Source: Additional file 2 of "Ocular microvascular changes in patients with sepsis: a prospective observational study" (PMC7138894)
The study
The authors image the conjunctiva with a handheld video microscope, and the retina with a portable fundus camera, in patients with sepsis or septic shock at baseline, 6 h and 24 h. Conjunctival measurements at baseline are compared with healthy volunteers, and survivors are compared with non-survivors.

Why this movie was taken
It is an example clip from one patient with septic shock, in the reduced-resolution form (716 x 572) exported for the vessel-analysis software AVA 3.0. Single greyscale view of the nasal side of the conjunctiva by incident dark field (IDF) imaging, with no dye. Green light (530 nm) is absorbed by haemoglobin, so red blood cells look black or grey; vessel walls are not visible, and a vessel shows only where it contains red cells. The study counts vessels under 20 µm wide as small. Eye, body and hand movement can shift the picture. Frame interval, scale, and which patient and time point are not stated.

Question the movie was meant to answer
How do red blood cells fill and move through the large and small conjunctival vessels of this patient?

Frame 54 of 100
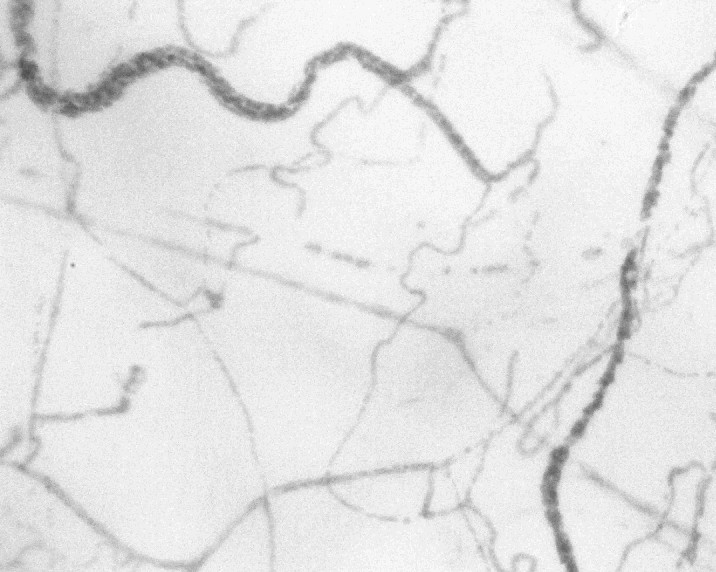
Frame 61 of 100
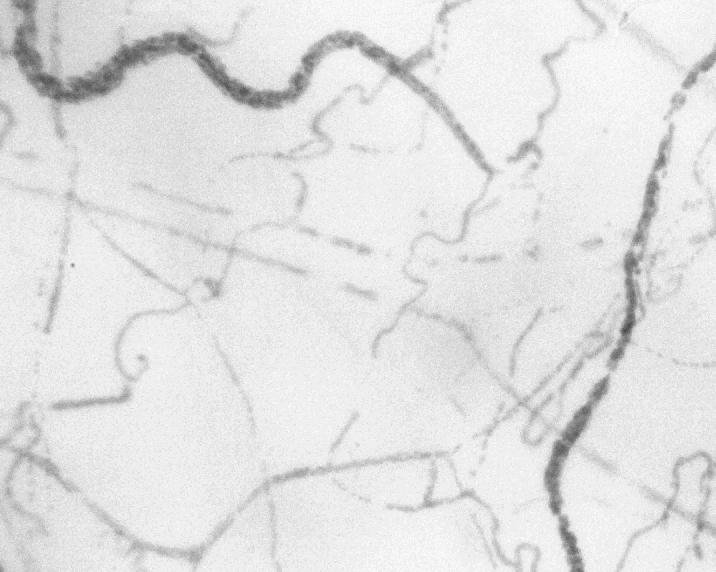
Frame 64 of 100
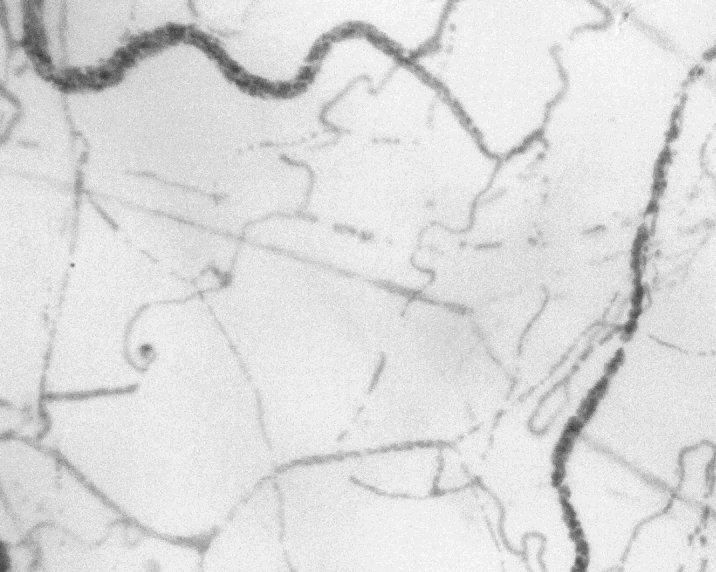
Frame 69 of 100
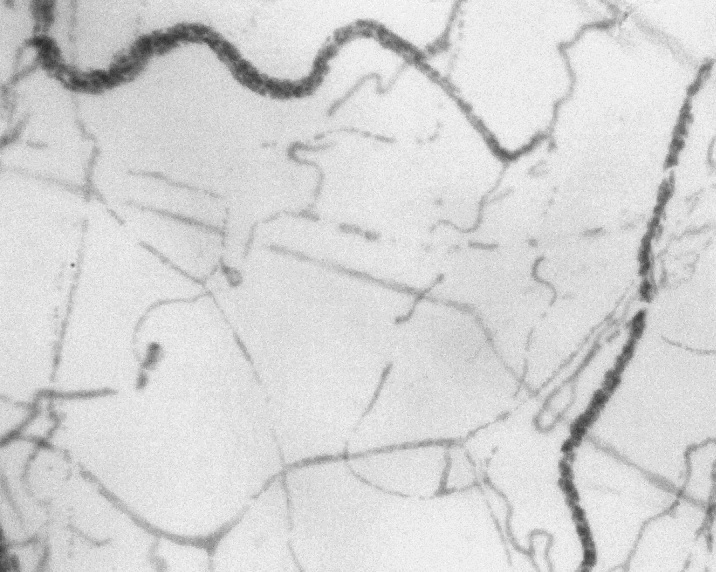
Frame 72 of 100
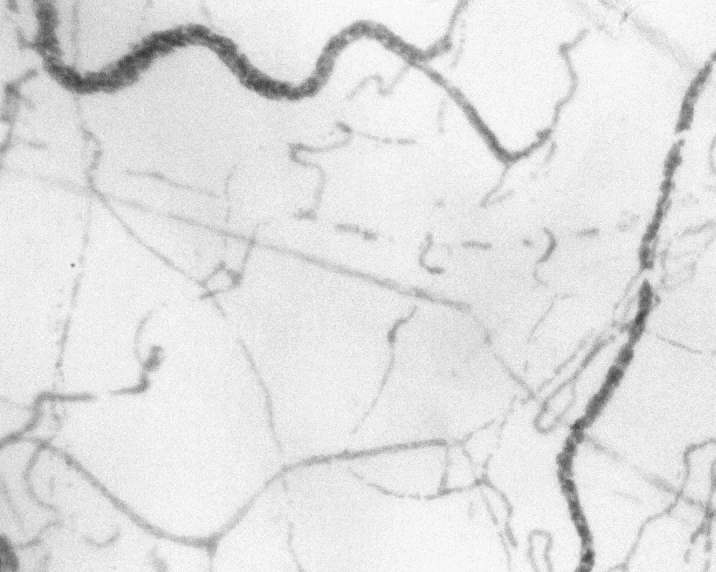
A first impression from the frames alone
Short, dense red-cell train slows and compacts as if following a slow, invisible cell. Seen: a short, dark train with clear plasma ahead almost stops while the venules run fast. It then rounds the S-bend and slows again at the hook, where its tail closes up on its head (78-81). Known: in capillaries, a slow leukocyte can collect red cells behind it and leave plasma ahead, and a leukocyte has no haemoglobin to show here. Inference: an unseen leukocyte or stiff cell at the train's head would explain a slowdown local to one capillary better than a change in driving pressure. The tight bend or a change in inlet pressure could also do it. The notes treat this as resistance only.

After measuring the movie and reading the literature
Capillary red-cell train nearly stops, then recovers
A short string of red cells nearly stops in one tiny eye vessel, but cells ahead and behind slow with it, two of three other strings slow as strongly at the same place, and part of the timing follows a rhythm shared with other vessels, so a hidden slow cell in this one string is not needed, though not ruled out.

The reader saw a short, dense train of red cells nearly stop in a thin capillary, with clear plasma ahead, and proposed an invisible leukocyte at its head. The test that would settle this, a leukocyte label or contrast, cannot be run on this movie.

The near-stop is real: the head falls from about 18 px/frame to 3 at frame 61, then recovers to 15-17. So is the gap ahead.

Three parts change on measurement. The head is not slow alone: cells upstream, within the train and beyond the gap creep at 2-4 px/frame together. A plug would do this too, so it does not decide. The train does not compact while stalled; it darkens further on, where two other trains also darken. And the closing of tail on head at the hook is the train folding through a hairpin; the same V appears at frames 30-36.

The reader's first refuting condition is largely met: of four gap-led trains, three slow strongly at the same stretch and the fourth eases. The second is met only in part. In this clip six of eight speed traces share a rhythm near 16.5 frames, unmatched in 2000 surrogates, and capillary speed correlates with the mean of three other vessels (r 0.44, p 0.0035). Four or five of six capillary minima fall within two frames of a minimum in each of four other vessels. Yet at frames 57-60 the venules run near their fastest while the capillary nearly stands still, correlations with single venules are only 0.19 and 0.29, and at frame 62 the capillary falls to 0.12 of its peak while neighbouring capillaries keep 0.71 and 0.88. The rhythm explains part of the timing; the depth is local.

If the clip runs at the 25 frames/s published for this camera type, the rhythm is about 91 per minute, plausible for these patients. That it is the heartbeat is inference. Bend resistance, a slower modulation, or leukocytes in the gaps could deepen the trough. The published sign, a bright band followed by a wide dark one, would fit all four trains; no cell is seen. Similar gap-led trains recur in Additional file 3, where no common pulse was found.

The passages read of the source paper do not discuss this; Fig 1a shows the same field. Leukocyte trains under this camera and cardiac variation of conjunctival flow are already in print. A leukocyte peculiar to this train is not supported, and not excluded.

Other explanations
1. Unseen leukocyte or stiff cell at this train's head. For: wide pale gap followed at once by a dark train is the published IDF sign of a leukocyte, and 4 of 4 trains have it; the depth of the stall is local; venules are fast at frames 57-60. A plug would slow every cell in an unbranched capillary, so shared slowing within it does not exclude this. Against: two other trains slow as strongly at the same place; gap length and density behind the head are steady through the stall, with no sign of cells collecting; no pale body seen in the movie or in Fig 1a, a weak test without a positive control. About 15%, rising if every gap carries a leukocyte (see novel case).
2. Fixed geometry alone. For: same stretch in 3 of 4 trains. Against: later cells cross it fast, and cells elsewhere in the capillary slow at the same frames. A likely contributor; about 20% as main cause.
3. Phase separation at the inlet node makes gaps and trains without leukocytes. Explains the gaps, not the timing; inference, not tested.
4. Image motion or splice: rejected.

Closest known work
Nearest: PMC7907405 (opened at passages). Cytocam IDF at 25 frames/s; a bright band followed at once by a wide dark band in a space-time diagram is read as a leukocyte with red cells accumulated behind it. Same: camera type, method, pattern, and the first reader's mechanism. Differs: surgical patients, not this eye tissue; no test for shared pulsation in the passages read. Left as new: only a conjunctival example in one septic-shock clip, with no cell shown.
PMC9493019 (opened at passages): same criterion, 'train formation', sublingual, 100-frame clips at 25 frames/s.
PMC8124391 (opened at passages): human conjunctiva; states that flow velocity varies with the cardiac impulse, citing a 940 ms period.
PMC6451216 (abstract opening only): conjunctival venule velocity in healthy eyes.
PMC6750893 (abstract opening only): red-cell effects on capillary-network flow.

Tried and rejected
Co-moving averages ahead of the heads showed only empty plasma; no positive control. Train length at frames 68-75 (71 to 38 to 66 px) rejected: the tail tracker jumps between features. Widths along the path unusable where other vessels cross. Left-capillary speed before frame 34 untrackable. Hook speeds at frames 75-80 not used (correlations 0.3-0.6, windows disagree). The end of the second train's track (frames 43-45) was ignored as a tracking failure. Pulse test in Additional file 3 gave no common period. First registration of other movies gave no output.

